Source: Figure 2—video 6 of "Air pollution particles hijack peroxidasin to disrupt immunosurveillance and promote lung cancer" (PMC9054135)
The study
The authors put fine particles from polluted air (PM1) or tobacco smoke (TSP) into the lungs of mice and study the lung matrix, T cells and tumour growth. Ex vivo, they film T cells added to slices of lung tissue.

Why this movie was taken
It belongs to a set comparing particle-exposed lung slices pretreated with PBS or with collagenase D, an enzyme that digests collagen. This one is the TSP-exposed, PBS-pretreated (no enzyme) slice. Jurkat T cells (human T cell line) stained with Calcein-AM are green; collagen IV in the mouse lung tissue is red. Slices are 50 µm frozen sections. Cells were added at one side of the slice, left for 1 h and rinsed; the chemokine IP-10 was then added at the other side (which side in the frame is not stated). Single-panel confocal view. The methods give one image every 3 min for 1 h, but no clock or scale bar is visible, and the file repeats frames (139 frames, about 30 distinct), so exact timing is unsure.

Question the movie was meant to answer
Do the T cells move on this tissue, how far and in which direction, and how does their movement relate to the collagen IV?

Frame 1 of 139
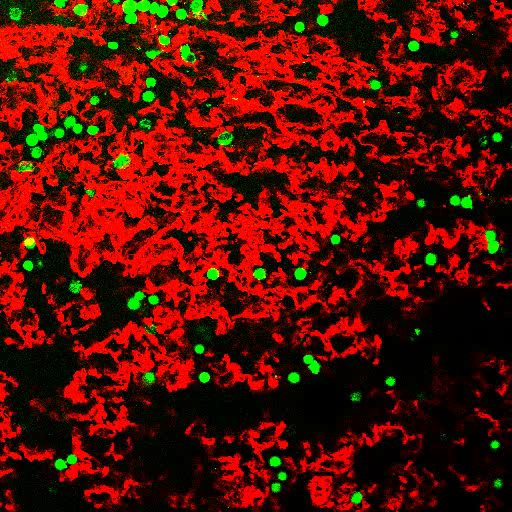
Live Jurkat T cells are resting on a frozen, and therefore non-living, slice of particle-exposed mouse lung, so any crawling must come from the T cells while the tissue supplies only scaffold and bound molecules. Collagen IV is a sheet-forming collagen of basement membranes; in lung it underlies alveolar epithelium and capillaries, and here it outlines thin, looping alveolar walls around unlabelled spaces. One broad region holds a much denser, compacted mesh, perhaps thickened or collapsed walls, though one image cannot separate that from the plane of sectioning.

IP-10 (CXCL10) normally attracts T cells through CXCR3, driving actin-based polarisation and crawling up the gradient. With collagen left undigested, the experiment asks whether this matrix lets the cells follow that cue.

At the start, most T cells are round, with no clear leading edge or trailing uropod, so they look attached but unpolarised. They sit singly or in small groups, many in collagen-poor gaps or along wall edges, with fewer inside the dense mesh; this may reflect where they settled or were retained after rinsing rather than migration. Most retain Calcein strongly, implying intact membranes; a few dim, patchy cells may be leaking dye or lie out of focus.

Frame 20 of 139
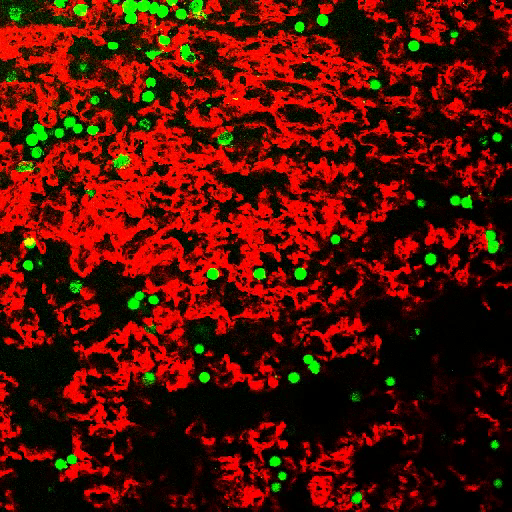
The T cells have stayed where they were. Singles, pairs and the row of cells in the collagen-poor gap beside the dense mesh all keep the same neighbours and the same contacts with alveolar walls, and nearly all remain round. This is only the second distinct image, about 3 minutes on at the stated interval. T cells in human lung tumour stroma average about 3 µm per minute (PMC4600956), so a crawling cell would have shifted by roughly one diameter; these shift by a few hundredths of one.

The collagen IV network also holds its position, so neither drift nor tissue deformation is hiding movement. The bright cells keep their Calcein, which argues against widespread membrane rupture as the reason for their stillness.

Because cells in open gaps are as immobile as those touching collagen, physical trapping by the mesh alone does not explain this. Possibly IP-10 has not yet diffused across to them, adhesion holds them in place, or they carry too little CXCR3; in one Jurkat control line only 2% of cells stained for it (PMC514893). The frames cannot distinguish these.

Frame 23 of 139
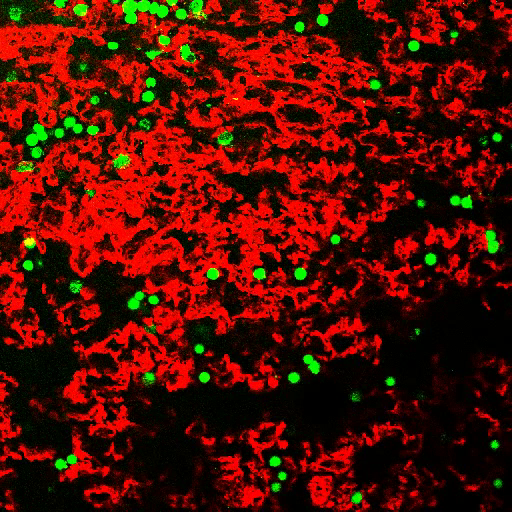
The T cells show no detectable movement or change of shape over this interval. Each keeps its position against the alveolar walls and its neighbours, and the collagen IV scaffold is unaltered. Because the file repeats images, these frames may all come from a single 3-minute time point, so this stillness adds little independent evidence that the cells are arrested.

One T cell of a touching pair, in a collagen-poor space, has an angular outline with a small point, unlike its round partner. This could be a small membrane protrusion or attached debris. It neither extends nor retracts here, so it cannot be read as a leading edge responding to IP-10.

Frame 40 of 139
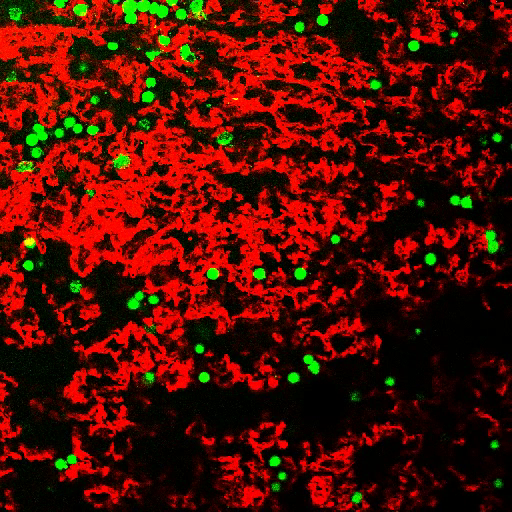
The T cells are still not migrating, and this interval adds real evidence because the image is a new one: the third distinct image, about 6 minutes in at the stated interval. The three cells spaced along the lower edge of the dense collagen IV mesh, the row in the gap and the pairs near alveolar walls all keep their places and remain round. None shows the elongated front and trailing uropod of a crawling T cell, so either IP-10 signalling has not triggered polarisation here or the cells cannot turn it into traction.

The angular T cell's small point now looks shorter, without the cell body advancing. The point was faint to begin with and dims by about as much as the collagen around it, so fading or a slight focus change explains it as well as a retracted protrusion, and it is not directed migration.

A few already faint, patchy T cells look smaller or dimmer, perhaps through Calcein leakage. Collagen IV on the sparser-walled side has also lost about a tenth of its signal since the start, which favours focus or bleaching. The bright majority keep their dye, so loss of membrane integrity still does not explain the lack of movement.

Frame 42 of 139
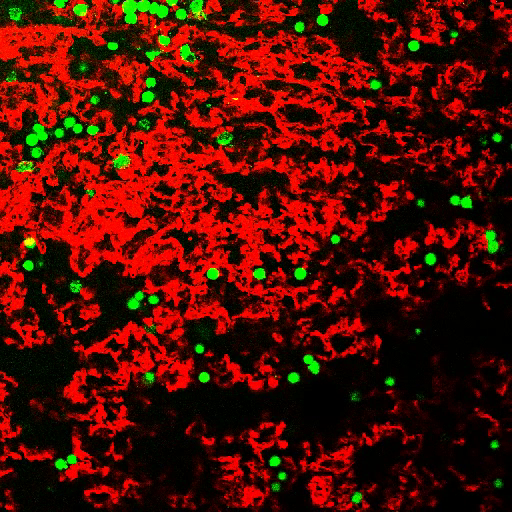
The T cells show no movement or change of shape here: the three beside the dense collagen IV mesh, the groups in the gaps and the pairs at alveolar walls stay round with the same neighbours, and the matrix around them is unchanged. This is the same time point repeated, so it says nothing new about whether IP-10 has reached the cells or whether CXCR3 is signalling.

Calcein is also steady, including in the patchy cell within the mesh, but a repeated image cannot show whether the fading noted earlier is continuing. These cells have not been seen crawling and then stopping, so "not migrating so far" is as much as the movie supports.

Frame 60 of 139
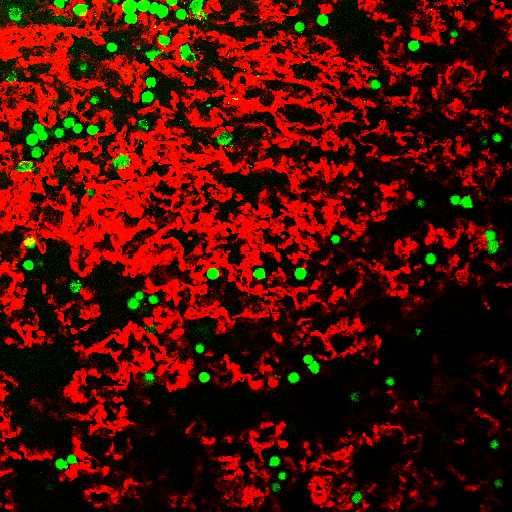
The T cells are still not migrating in this fourth distinct image, about 9 minutes in at the stated interval. The three beside the dense collagen IV mesh, the row in the gap and the pairs at alveolar walls keep their positions, and none has formed a front and uropod.

One T cell in a collagen-poor space just under the compacted band does change: it was flattened and is now rounder, its centre moving by less than a fifth of a cell width while the collagen around it stays put. Its lower edge fills outward and its upper edge weakens, while its long axis hardly shortens. A disc-shaped cell tilting, rolling or shifting in focus would do this at least as readily as cortical actomyosin rounding it up. It gains almost no ground, so it is not evidence of chemotaxis.

In one pair at an alveolar wall, the lower T cell's Calcein has become patchier while its partner stays bright. That difference between neighbours hints at local dye loss or declining health, though a slight focus shift remains possible. Several already faint cells also dim slightly, as does collagen IV in places, so bleaching or focus may contribute there.

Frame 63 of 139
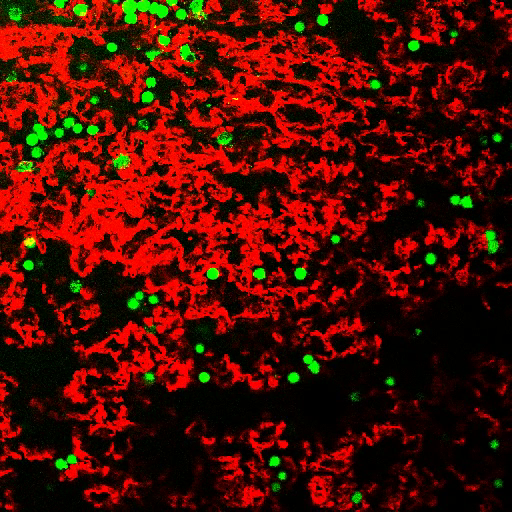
The T cells neither move nor change shape here. The three beside the dense collagen IV mesh, the row in the gap and the pairs at alveolar walls all stay round with the same neighbours, and the scaffold around them is unchanged. These frames are probably repeats of one 3-minute time point, so they cannot show whether IP-10 has begun to act through CXCR3, and they add nothing to the case that the cells are not migrating.

For the same reason, the T cell that had become round under the compacted band, and the lower cell of the alveolar-wall pair with patchy Calcein, look just as they did. Whether the rounding lasts, or the dye loss continues toward cell death, needs a genuinely later image.

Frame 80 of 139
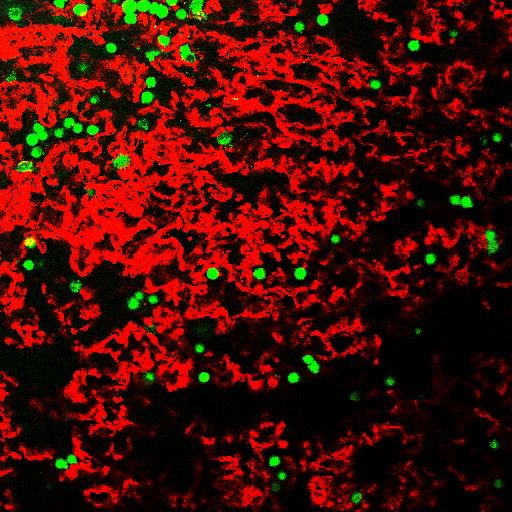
The T cells are still not migrating in this fifth distinct image, about 12 minutes in at the stated interval. The three beside the dense collagen IV mesh, the row in the gap and the pairs at alveolar walls keep their positions and show no front or uropod. The cell under the compacted band has stayed round and edges on by under a tenth of its width, in the same direction as before.

Near it, a wedge-shaped T cell beside a collagen strand becomes more compact: its pointed end weakens, its opposite side fills, and its length drops by about a seventh. The filling side brightens against the general fading, so this is a real change in the cell or its tilt. It may be a short process being withdrawn, but the body gains almost no ground.

Several T cells dim on the sparser-walled side of the slice, while the alveolar-wall collagen IV around them also fades. Because cell dye and fixed scaffold weaken together, a slight focus change or bleaching is likelier than synchronous Calcein leakage. In the alveolar-wall pair, the upper cell now also looks less uniformly bright, which weakens the case that only its partner was losing dye.

Cells in open gaps remain as still as those at collagen, so this movie still does not single out the matrix as the barrier; weak CXCR3 signalling or firm adhesion would look the same.

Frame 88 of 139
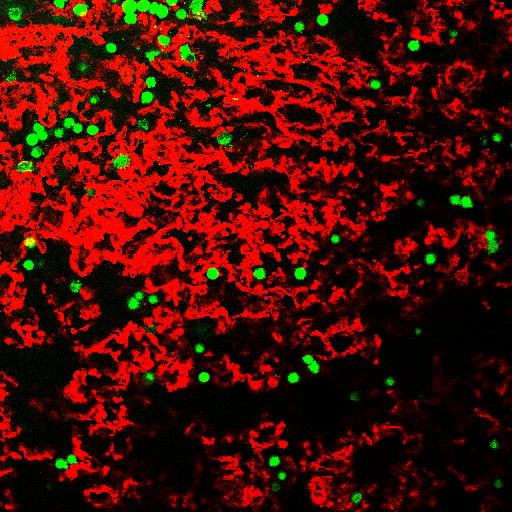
The T cells show no migration or polarisation here. The three beside the dense collagen IV mesh, the row in the gap and the alveolar-wall pairs all keep their places and round outlines, and the patchy cell within the mesh is unchanged too. These frames repeat the previous time point, so no new time has been sampled and the stillness adds nothing to the case against a response to IP-10.

For the same reason, the steady Calcein and collagen IV cannot show whether the dimming on the sparser-walled side is progressing or has stopped. Whether those T cells are losing dye remains open, and membrane integrity alone would not show that they can signal through CXCR3 or crawl.

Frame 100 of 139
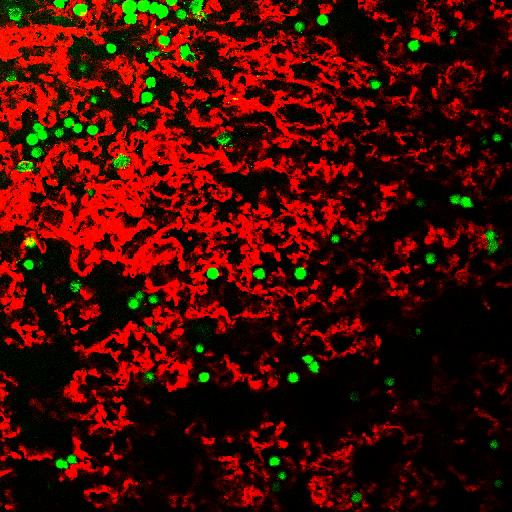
The T cells are still not migrating in this sixth distinct image, about 15 minutes in at the stated interval. The three beside the dense collagen IV mesh, the row in the gap and the alveolar-wall pairs keep their positions and round outlines.

The clearest displacement is in the collagen-poor space under the compacted band. The formerly flattened T cell has now crept about a quarter to a third of its diameter since the start, and the wedge-shaped cell and the lower cell of a nearby pair have shifted less, in roughly the same direction, while the collagen around them has not moved. T cells in lung tumour stroma, at about 3 µm per minute (PMC4600956), cover that distance in a minute or so. Passive settling or rolling of loosely held cells fits as well as very slow crawling, and neither shows whether IP-10 engaged CXCR3.

The fading continues on the sparser-walled side. Several T cells there lose Calcein signal, including the single cell near the alveolar-wall pair, and collagen IV in the neighbouring walls weakens too. The fixed scaffold cannot leak dye, so a shared focus shift or bleaching remains likelier than a wave of cell death. The brightest T cells look steady, although saturated signal could hide a loss.

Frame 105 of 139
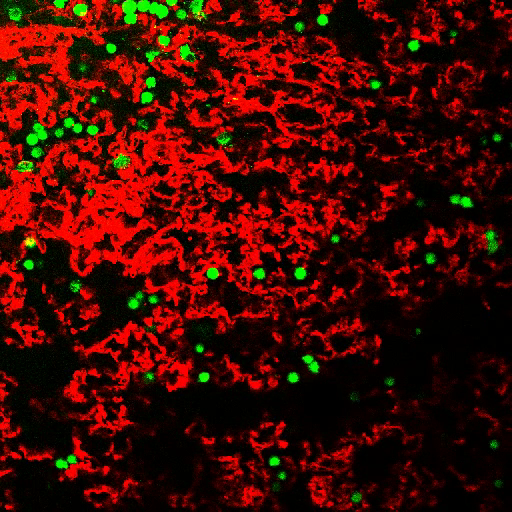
The T cells do not move or change shape here. The cells beside the dense collagen IV mesh, the row in the gap and the alveolar-wall pairs keep the same places, outlines and neighbours. These frames repeat one time point, so they add nothing on whether IP-10 is acting through CXCR3, and the steady Calcein and collagen IV do not show that the fading has stopped.

My earlier mention of firm adhesion needs a caveat: T cells strongly held by integrins on other surfaces often flatten and spread, whereas most of these stay round. In collagen, a round outline is typical of sessile T cells, which polarise before they migrate (PMC2276041). They may be only loosely tethered, although a single optical section could miss a spread base.

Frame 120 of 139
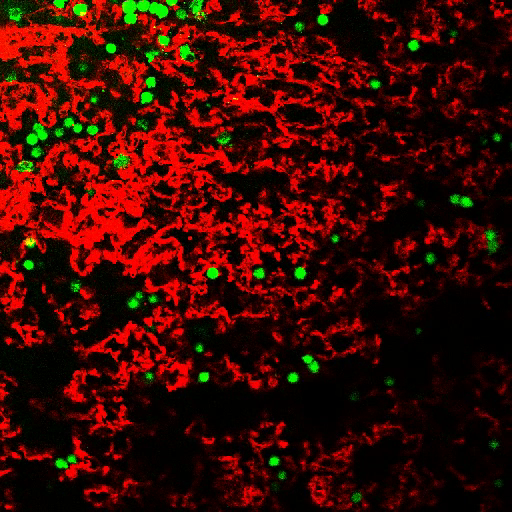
The T cells still do not migrate in this seventh distinct image, about 18 minutes in at the stated interval. The three beside the dense collagen IV mesh, the row in the gap and the alveolar-wall pairs keep their places and stay round, without a front or uropod; collagen-poor gaps give them no more movement than walls do. If only 18 minutes have been sampled, a slow start to crawling remains possible, as do late or weak IP-10 delivery and poor CXCR3 signalling.

Of the three cells beside the mesh, the middle one now has dimmer, grainier Calcein while its neighbours look steady. It could be losing dye, but collagen IV in the nearby mesh also weakens and its strands look thinner, so bleaching or a slight focus shift explains both more simply; saturated signal could hide a similar loss in its neighbours.

Collagen IV has weakened gradually across the whole slice, least in the compacted region and by about half on the sparser-walled side. That gradient fits a slight tilt or uneven bleaching. Thinner-looking strands are not evidence of matrix digestion, since the network keeps its layout and no collagenase was added.

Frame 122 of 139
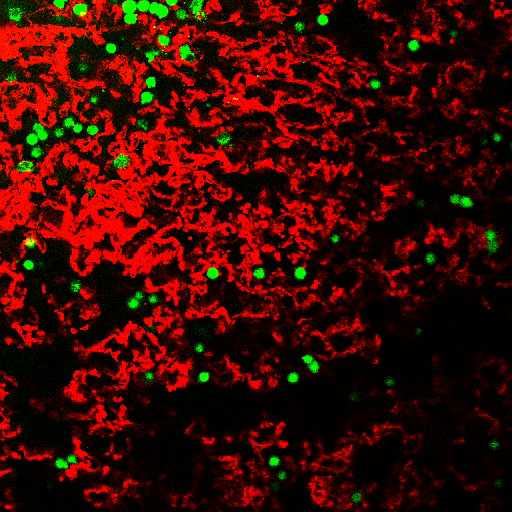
The T cells do not move, polarise or change shape here: the three beside the dense collagen IV mesh, the row in the gap and the alveolar-wall pairs all keep their places and neighbours. This is the same time point repeated, so it adds nothing on whether IP-10 has reached the cells or engaged CXCR3.

The middle cell of the three keeps the same grainy Calcein, and collagen IV strands in the nearby mesh look no thinner. The lack of further fading cannot separate bleaching or a focus shift from slow dye loss, because no new time has been sampled.

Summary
Live Jurkat T cells rest on a non-living slice of TSP-exposed mouse lung with undigested collagen IV, where IP-10 should polarise them through CXCR3 and draw them up a gradient. The file holds only seven distinct images, each repeated about 20 times. At the stated 3 minutes per image they span about 18 minutes; the companion movies checked hold 16 to 20 images, so this clip probably does not cover the full hour.

At the start, most cells are round and sit singly or in small groups, many of them in collagen-poor gaps or along alveolar walls. Through the last image (frames 120–139) they keep the same neighbours, and none forms a sustained front and uropod. One flattened cell beneath the compacted collagen band becomes rounder between frames 40 and 60 and creeps about a quarter to a third of its diameter by frame 100. A wedge-shaped cell nearby becomes more compact by frame 80.

Calcein weakens in many cells, most on the sparser-walled side, while collagen IV fades with a similar gradient, least in the compacted region and by about half on the sparser side. A shared fading of cell dye and fixed scaffold fits a slight tilt in focus or bleaching better than widespread death. The collagen network keeps its layout and position.

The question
The movie answers this partly. It is clear on movement over the time sampled: the T cells do not migrate. Reliably tracked cells end a median of about 0.06 cell diameters from where they began, and at most about 0.3, so there is no meaningful direction of travel, and the IP-10 side is not stated anyway. The same tracking does find movement elsewhere: over the first seven images of the native-slice movie some T cells move nearly a diameter and change shape.

The relation to collagen IV is unresolved. Cells in gaps are as still as cells touching collagen, so local trapping by the mesh cannot be the whole explanation. In the TSP slice treated with collagenase D, trackable cells shift more over the first seven images (median about 0.1 diameters, up to 0.6), but most also stay near their starting places, and cells that left could not be followed. Undigested matrix might restrain the cells, but so might late IP-10, poor traction or scarce CXCR3; one Jurkat control line had only 2% CXCR3-positive cells (PMC514893). Separating these needs longer paired movies and a control showing that these cells migrate to IP-10.

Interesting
1. Several patchy T cells overlap collagen IV signal (frame 1, including a cell within the dense mesh). They could lie against or beneath strands, or be damaged cells binding the collagen stain. Overlap is clear, cause uncertain. Z-stacks with a membrane-impermeant death dye would separate these.

2. The flattened cell becomes rounder at frame 60 and stays so. Its lower edge fills while its long axis hardly shortens, so tilting or rolling fits at least as well as cortical actomyosin contraction or lost adhesion. I am fairly sure of the outline change but not of its cause. Faster 3D imaging with an actin reporter, with and without a myosin inhibitor, would test this.

3. The rounded cell, the wedge-shaped cell and the lower cell of a nearby pair, all in or near the collagen-poor space under the compacted band, shift slightly in roughly the same direction by frame 100. The other cell of that pair, the row in the gap and the surrounding collagen stay put. This could be weak tethering with passive creep, or very slow movement. The shifts are measurable against the collagen, but their cause is uncertain. Dead cells or beads and a no-IP-10 slice would distinguish them.

